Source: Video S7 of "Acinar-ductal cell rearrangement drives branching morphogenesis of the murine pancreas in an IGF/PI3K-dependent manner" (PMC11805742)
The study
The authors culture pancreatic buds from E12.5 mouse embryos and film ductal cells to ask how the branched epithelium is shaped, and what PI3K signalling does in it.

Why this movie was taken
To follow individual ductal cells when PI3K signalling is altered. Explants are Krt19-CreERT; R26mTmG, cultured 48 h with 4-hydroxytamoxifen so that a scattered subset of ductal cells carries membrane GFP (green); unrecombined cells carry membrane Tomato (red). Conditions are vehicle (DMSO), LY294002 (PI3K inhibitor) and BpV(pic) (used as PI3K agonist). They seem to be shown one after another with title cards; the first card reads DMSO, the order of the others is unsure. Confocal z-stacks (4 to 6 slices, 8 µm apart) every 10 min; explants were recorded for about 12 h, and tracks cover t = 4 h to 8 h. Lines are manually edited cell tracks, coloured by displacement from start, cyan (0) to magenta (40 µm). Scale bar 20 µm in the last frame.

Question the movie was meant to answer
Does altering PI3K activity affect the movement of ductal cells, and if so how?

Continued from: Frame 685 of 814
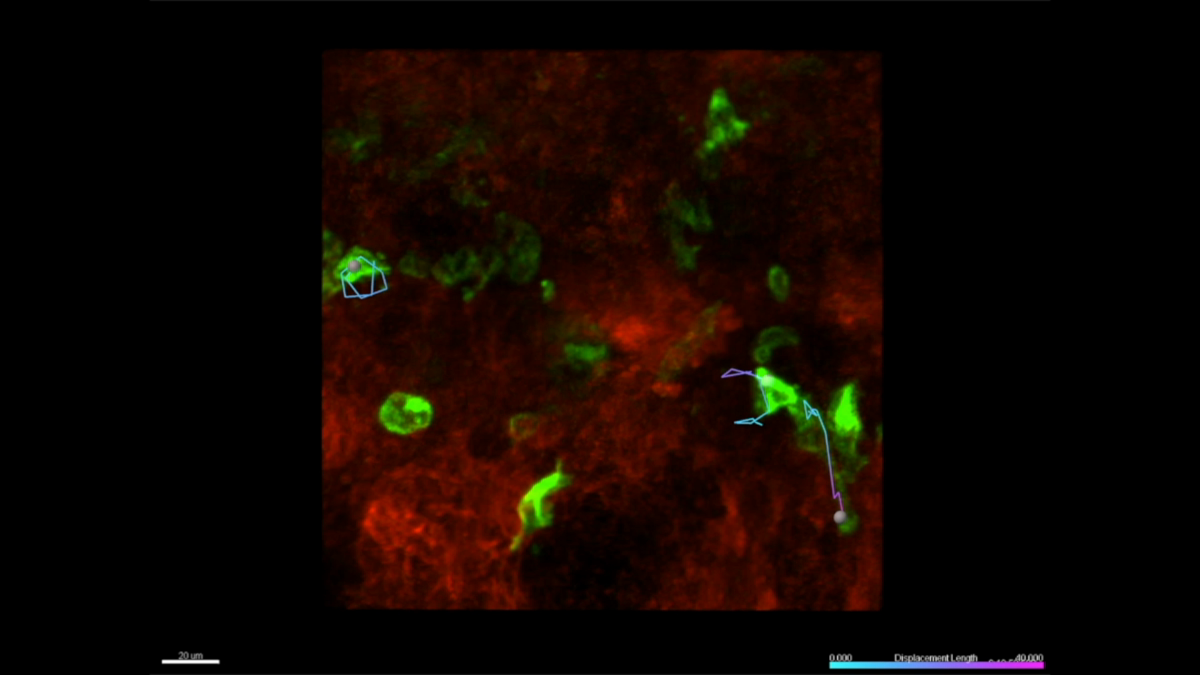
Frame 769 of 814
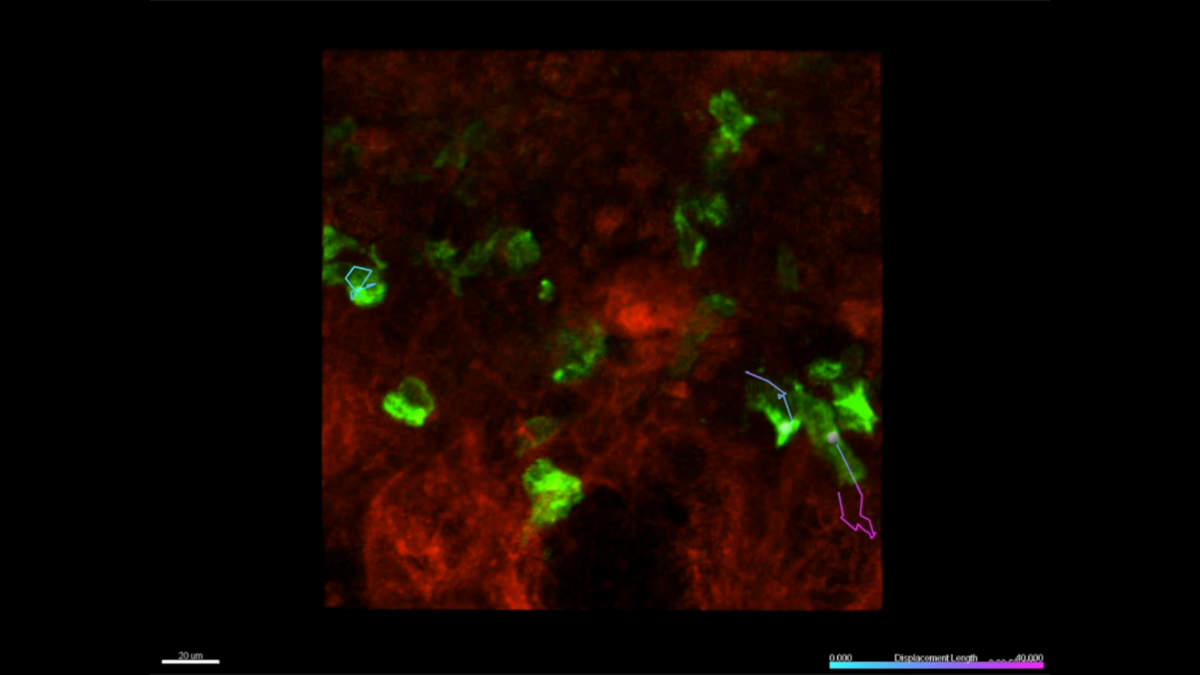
BpV(pic)-treated ductal cells keep reaching and pulling back, so their excursions often fail to become lasting travel, over probably about two hours. The dim tracked cell holds its long process out for most of that time, then quickly withdraws its tip by roughly 15-20 µm and thickens into a column. Its spot swings back nearly 40 µm, partly because it now marks the body, which strengthens the case that the jump to the tip was protrusion rather than migration. The bright tracked cell fans out, stretches into a slanted spindle and recompacts, with its body netting less than 10 µm. Rac-driven extension alternating with actomyosin contraction is likely.

Whole-cell relocation also occurs: the untracked crescent-shaped cell beside them rounds up and moves about 20 µm toward the bright neighbour, mostly in the second half. Other cells broaden in place, and the lone tracked cell shifts only several micrometres. BpV(pic) cells thus seem very active, but persistence is not clearly raised.

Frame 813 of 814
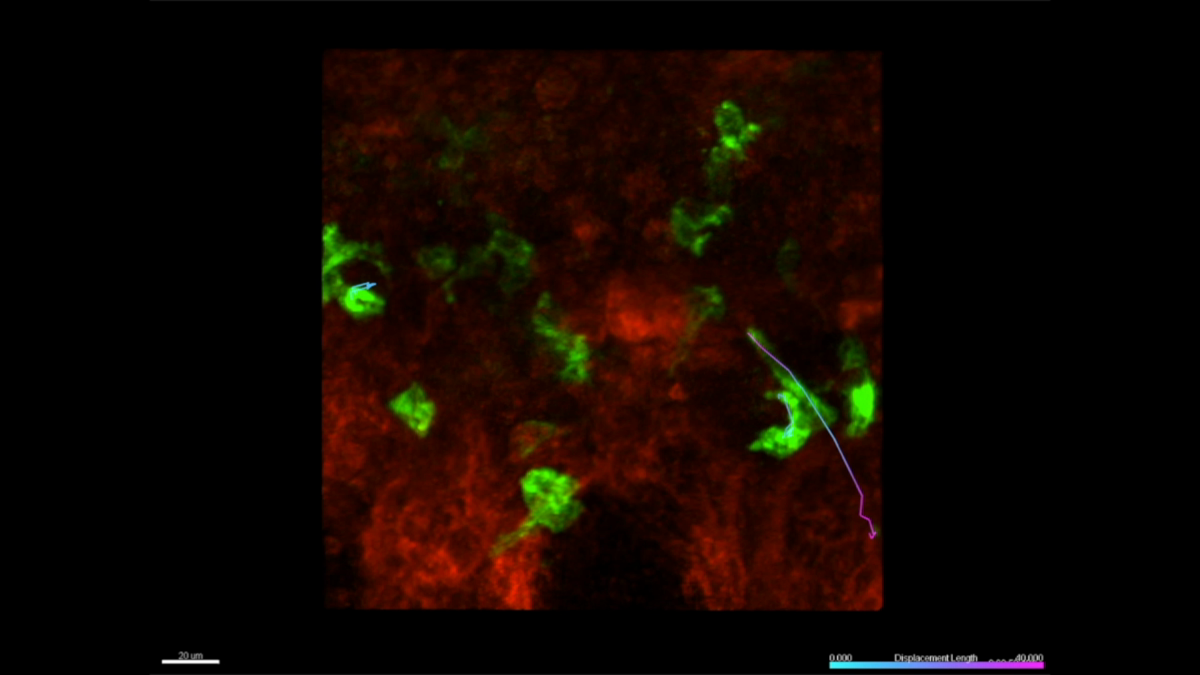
The dim BpV(pic)-treated cell reverses its polarity and begins to travel, over probably 40-60 min. Its marker first jumps to the opposite end of a nearly stationary column; then its old front retracts roughly 20 µm while the new end extends a thin process about as far. Both ends shift together, so I must amend my earlier reading of protrusion alone, though the marked tip still exaggerates body travel. Rac-driven extension coupled to actomyosin retraction is likely.

The bright tracked cell throws a process about 28 µm away from it, then withdraws half of that and curls into a crescent beside it, its spot almost fixed. The lower round cell sends out a roughly 17 µm process without relocating, and the lone tracked cell barely moves.

Across this movie, marked points move least under LY294002 and fastest under BpV(pic), fitting PI3K promoting ductal cell activity. Net travel does not follow the same order: because BpV(pic) cells keep reversing, their tracked bodies end only about 10 µm from their starts, no further than controls, three of which ended 15-25 µm away. So raised PIP3, if the drug achieves it, seems to increase reach rather than sustained relocation. Few cells, mixed marker placement and drug off-targets keep this suggestive.

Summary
Ductal cells sit in a branching epithelium, so they can change place only by exchanging neighbours or being carried with the tissue. Each condition is a separate explant shown as 29-31 images, about 5 h at 10 min each; the LY294002 sequence probably has a gap just before frame 425. Tissue drift was only 1-2 µm.

In DMSO (frames 47-273), cells extended, contracted and often reversed, yet three of four tracked cells ended well away from their starts. One made a roughly 25 µm run, mostly between frames 145 and 229, in about two hours, then paused; another crept nearly 20 µm and a third about 15 µm, in different directions. That argues against bulk carriage.

Under LY294002 (321-531), cells still reshaped, but the three tracked ends finished 2-5 µm from their starts as bodies pivoted about them; some untracked cells broke into pieces from about frame 425.

With BpV(pic) (579-813), cells threw out long processes and withdrew them, and some bodies relocated by 15-20 µm for a time; in the last hour or so one reversed its polarity. This probably reflects Rac-driven protrusion alternating with actomyosin contraction. No molecule downstream was imaged.

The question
Partly answered. Altering PI3K appears to change ductal cell movement. Tracked points advance about 1.2 µm per image under LY294002 (321-531), 2.4-3.7 µm in controls (47-273) and 5-6 µm with BpV(pic) (579-813), and the longest reach is under BpV(pic). Inhibition therefore goes with less travel of marked points, although shape change persists, as in zebrafish islet cells, where PI3K inhibition reduced fine protrusions but not overall membrane motility [PMC5818004]. BpV(pic) does not give more lasting travel: its tracked bodies end only about 10 µm from their starts, no further than controls, because cells often reverse.

The evidence is limited to three or four tracked cells and one explant per condition. Spots jump between cell ends, inflating BpV(pic) values, and sit on narrow ends under LY294002, hiding body swings of about 15 µm. Across all labelled cells, the pattern changes about as fast in the three conditions, so the contrast rests on the tracked cells. Both drugs have off-targets.

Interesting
First, LY294002-treated cells swing their bodies around nearly fixed narrow ends (327-531), and two such ends stay about 6-7 µm apart up to frame 429, before one marker slides along its neck. PI3K might be needed to release an apical anchor. I am fairly confident of the pivoting, not of the anchor's identity. Imaging ZO-1 or a lumen marker with whole-cell segmentation would test this.

Second, a BpV(pic)-treated cell retracts its old front as its opposite end extends (769-813). Global PIP3 could make front and rear interchangeable, which would explain high activity with little net travel. Confidence is moderate for one cell; a live PIP3 sensor, with PTEN deleted mosaically, could show whether PIP3 switches ends first.

Third, some LY294002-treated cells break into bright pieces (425-531), perhaps through lost Akt survival signalling; no such chains of pieces stand out in the other two conditions. Confidence in the break-up is moderate and in its cause low, since turnover or phototoxicity could explain it. A caspase-3 reporter, compared with DMSO and with a more selective PI3K inhibitor, would test this and whether death contributes to reduced movement.

